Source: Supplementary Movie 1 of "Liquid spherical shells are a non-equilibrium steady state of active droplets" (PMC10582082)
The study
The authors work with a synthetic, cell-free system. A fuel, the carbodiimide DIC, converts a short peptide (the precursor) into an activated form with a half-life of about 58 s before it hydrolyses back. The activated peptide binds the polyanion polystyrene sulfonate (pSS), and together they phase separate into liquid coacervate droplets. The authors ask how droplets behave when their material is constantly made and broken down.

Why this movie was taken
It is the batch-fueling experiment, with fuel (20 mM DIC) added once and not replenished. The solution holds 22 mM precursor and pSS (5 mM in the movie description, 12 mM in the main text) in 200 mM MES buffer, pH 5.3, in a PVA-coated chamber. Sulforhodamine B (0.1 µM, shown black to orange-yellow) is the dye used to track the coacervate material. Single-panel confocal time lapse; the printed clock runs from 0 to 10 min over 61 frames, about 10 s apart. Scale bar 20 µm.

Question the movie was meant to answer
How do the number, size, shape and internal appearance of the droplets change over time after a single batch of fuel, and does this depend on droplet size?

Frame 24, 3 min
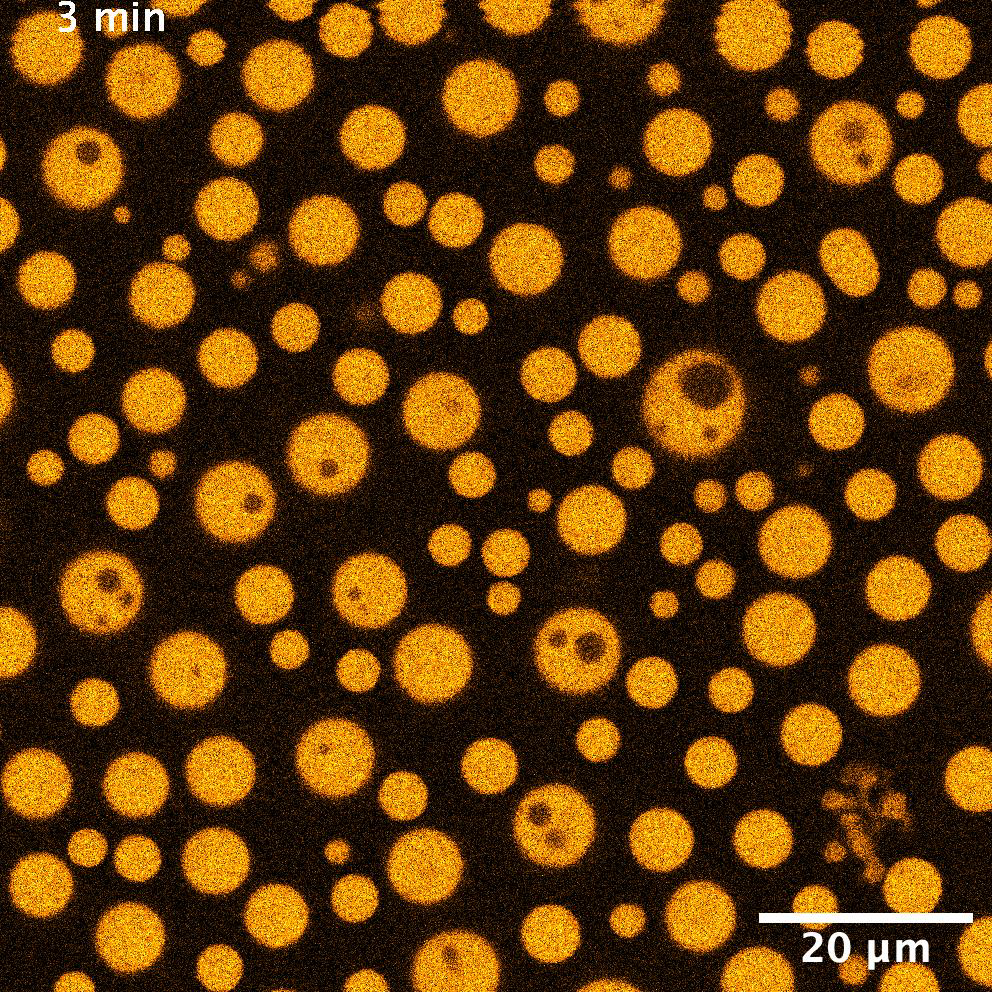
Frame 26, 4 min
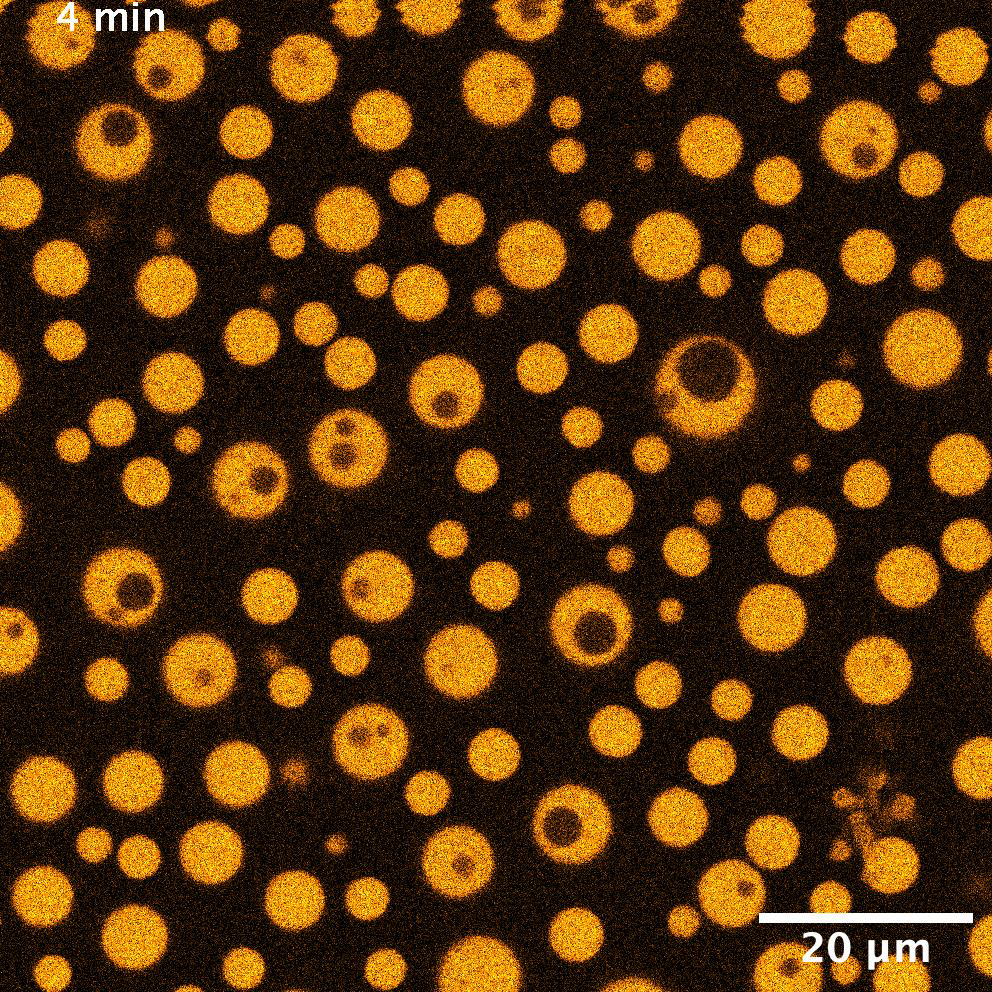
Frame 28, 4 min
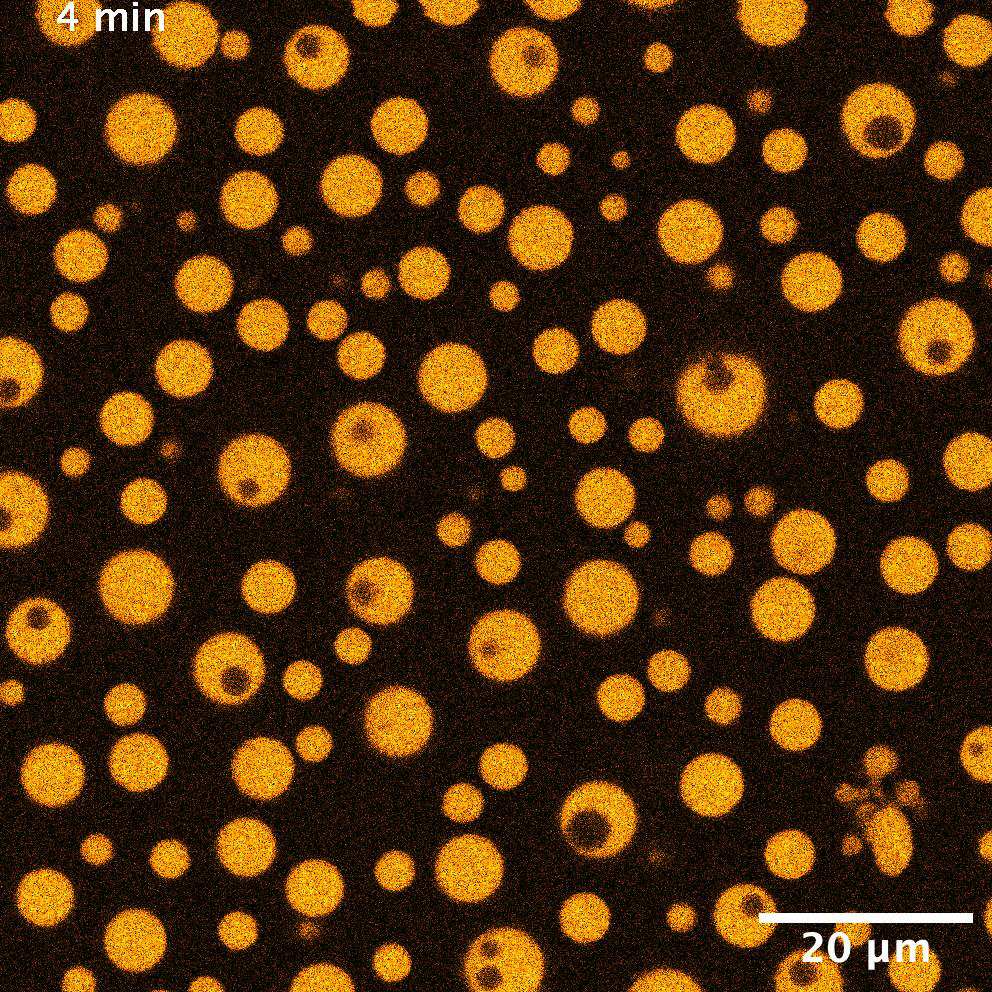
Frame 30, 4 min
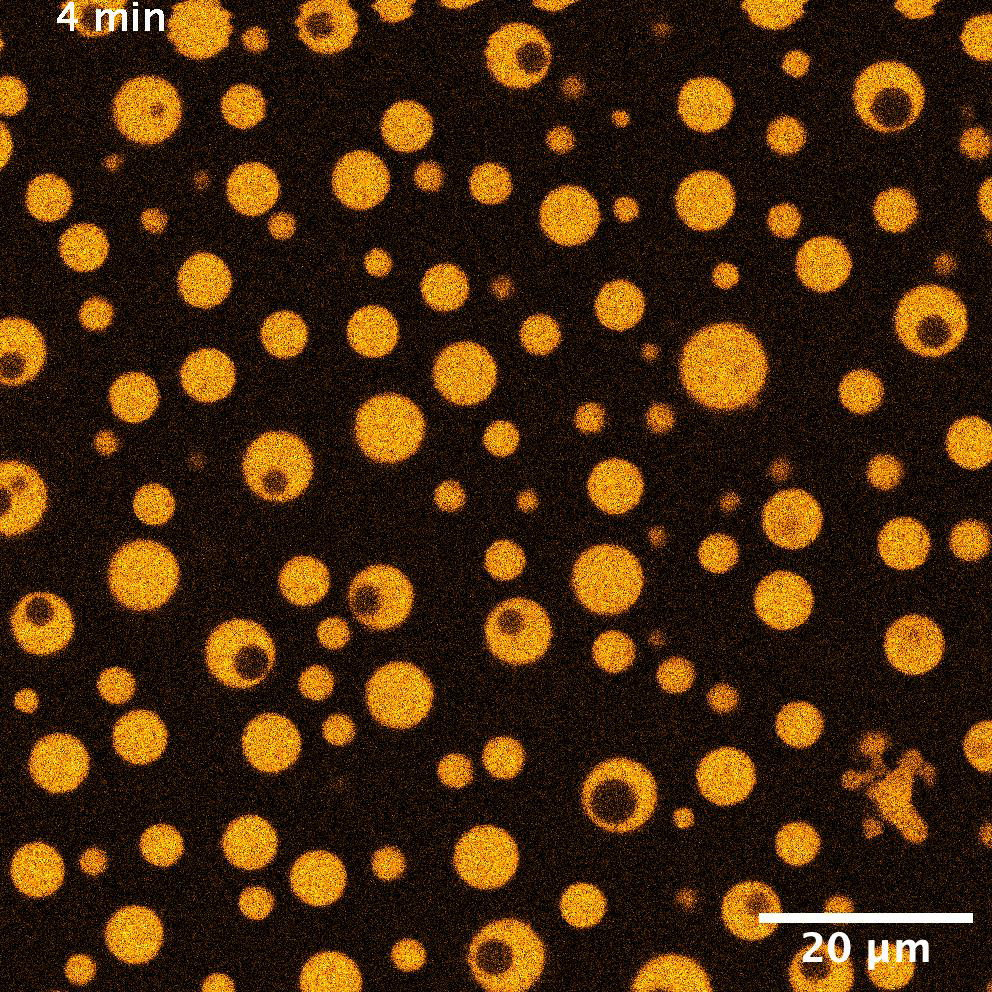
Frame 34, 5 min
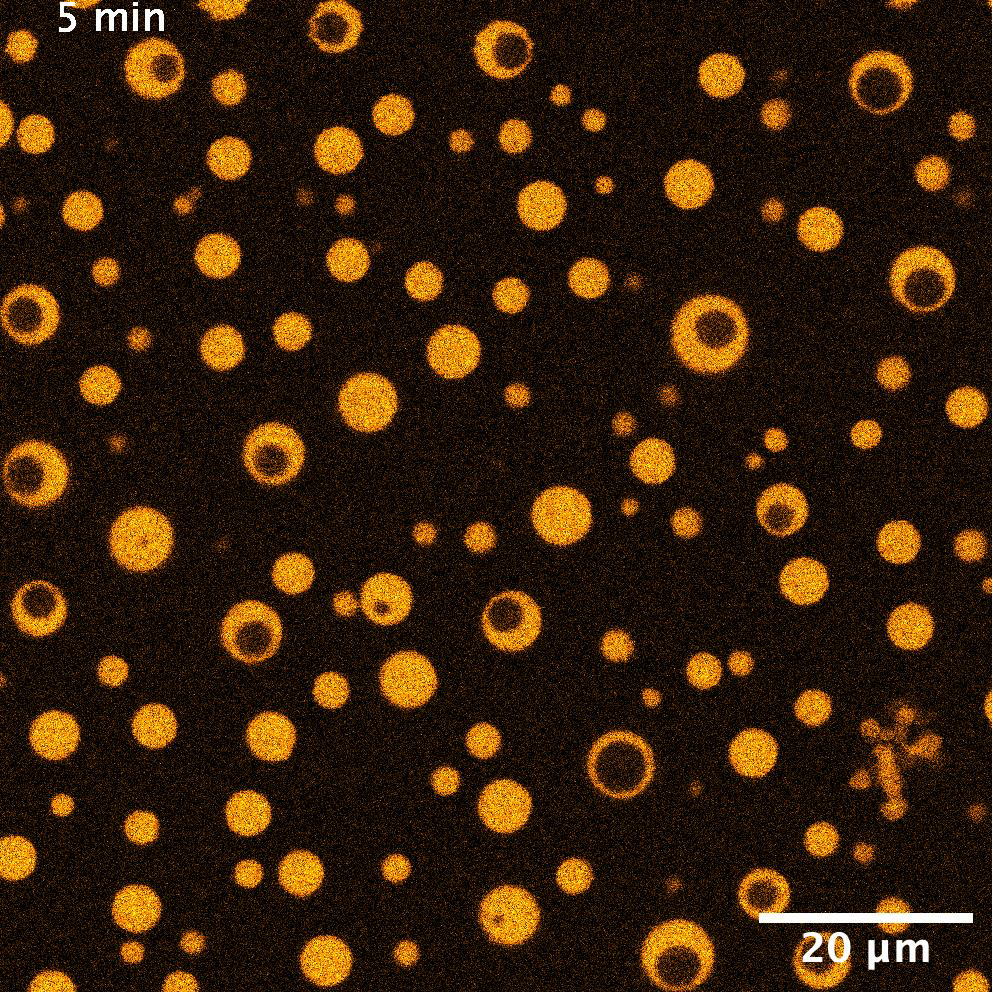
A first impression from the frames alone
Filled or hollow state depends on a droplet's history: early-purged droplets stay filled while equal-sized neighbours become thin shells. Seen: following neighbours frame by frame, about three droplets with small or large cavities at frames 25-26 are evenly filled at frame 28. They stay filled through about frame 40 while shrinking from about 7 to 4 µm. Close neighbours that kept their cavity at frame 28 hollow into thin rings by frames 35-38. At frames 31-35, filled and hollow droplets of about 5-6 µm sit a few µm apart in the same bath. Inference: size and time do not fix the state. A droplet may need to be larger to nucleate a cavity than to keep one (hysteresis), or an early purge may remove the precursor or pSS that would feed a new cavity. The background expects size dependence, not memory.

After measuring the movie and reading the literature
Some burst droplets stay solid beside hollow neighbours
In one movie of droplets running out of fuel, 4 of 11 droplets that lost their internal bubble early stayed solid to the end of tracking while neighbours of the same size became thin shells, but 5 of the 11 hollowed out again.

The tests that would decide this, z-stacks, replicate fields and a cavity-opening rate matched for size and time, cannot be run on one single-plane movie. What follows is a count of fates, with an inferred cause.

As fuel runs low, large coacervate droplets develop dilute cavities. The first reader proposed that a droplet that empties early stays filled while equal-sized neighbours thin into shells.

The contrast exists. At frame 28, seven hollow droplets (6.2-7.1 µm) and seven purged filled ones (6.5-7.2 µm) have the same diameters (AUC 0.45). The rule does not hold generally. Of 11 droplets that empty between frames 25 and 30, four stay filled to frames 42-46, one stays filled until frame 41, five hollow again within about seven frames, and one is lost at the edge.

Emptying looks real overall: 12 of 15 purges shrink more as expected for expulsion than for a cavity leaving the plane. It is weaker for early purges (6 of 9). Two of the three that disagree, 84 and 30, later re-hollow and may have kept hidden cavities; all five long-filled droplets fit expulsion better.

Post-purge diameter sorts most fates near 6.7 µm, close to twice the paper's 3.3 µm instability radius. This is fragile: p=0.028, but 0.066 without two poorly measured droplets, and track 94 stays filled from 7.3 µm. Tracks 77 and 102 open first cavities at smaller sizes than purged droplets that stay filled. A cavity that is harder to open than to keep is the best single account, at about even odds; chance nucleation remains open.

Late on, 11 of 15 scored once-hollow droplets reopen a cavity, against none of 14 never-hollow ones. The never-hollow droplets are smaller, seven once-hollow droplets were not scored, and 53, 145 and 85 show a remnant straight after collapse, so this is no proof of memory. It does speak against a purge removing what a new cavity needs.

The source paper already reports expulsion, collapse and repetition, shows one droplet doing it (Fig. 2e), models droplet/shell coexistence and says initial conditions can select the state. What is left is the same-size comparison and the count. DNA droplets with popping vacuoles are the nearest outside case. No other movie I viewed contains a purge. I did not open the Supplementary Fig. 2 images.

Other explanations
(a) Chance nucleation with a size-dependent rate and no memory beyond the reset itself. For: 77 and 102 open a cavity while never-hollow 91, 41 and 38 of nearly equal size do not; 94 is an exception to any sharp cut. Against: the larger stayers 63 and 57 (4.5 and 4.0 µm at frame 38) do not reopen while smaller collapsed shells do. Not excluded; about 25%.
(b) Incomplete purge or a hidden cavity that regrows. For: 53, 145 and 85 show a dark spot straight after collapse; 84 and 30 fit out-of-plane better than expulsion. Against: 84 looks filled for about 6 frames and 109 for about 13. It explains much of the re-hollowing but not the stayers; about 20%.
(c) Purge removes material needed for a new cavity (first reader). For: 4 of 11 never reopen. Against: 5 of 11 reopen soon; dye core signal is nearly equal (1.036 vs 1.040 at frame 30; 1.042 with n=2 vs 1.058 at frame 34), though dye is not a composition assay. About 5%.
(d) Stayers really hold out-of-plane cavities. Against: all 5 long-filled droplets fit expulsion better, and they look filled over many frames while shrinking. Not excluded for small cavities in one plane.

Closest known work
Nearest: PMC10582082 (source, opened). Same: this experiment, expulsion, repeated hollowing, size dependence, model coexistence, and the remark that initial conditions can select the state. Left as new: only the count of fates after purge (4 of 11 stay filled, 5 of 11 re-hollow) and the same-size comparison with hollow neighbours.
PMC10275875 (opened, keyword passages): enzyme-cut DNA droplets in which certain larger droplets repeatedly grow and pop vacuoles. Same: cyclic hollowing and bursting. Differs: enzyme-driven osmotic growth; no memory test in the passages returned.
PMC9828839 (opened, keyword passages): vacuoles in fuel-driven pSS droplets as fuel runs low. Differs: no purge or history in the passages returned.
PMC9400878 (not opened, abstract opening only): single-droplet analysis of fuel-driven droplets.

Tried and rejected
Rejected: diameter at frame 28 as full predictor (AUC 0.45); purge as a lasting block on new cavities (5 of 11 re-hollow soon). Weakened: out-of-plane loss as the general cause of filling (12 of 15 fit expulsion better, but 84, 30 and 19 do not). No support: last-cavity volume fraction as predictor of reopening (p=0.20, n=12); dye core difference. Fragile: post-purge diameter sorting (p=0.028, or 0.066 without two poor measurements). The late 11 of 15 vs 0 of 14 comparison is not size-matched: at frame 40 the never-hollow droplets are 2.2-3.0 µm, and among reopeners only 77 (about 2.9 µm) clearly falls in that range. No frozen frames. Two re-tracking attempts lost thin shells or locked on to neighbours; invalid segments were ignored.

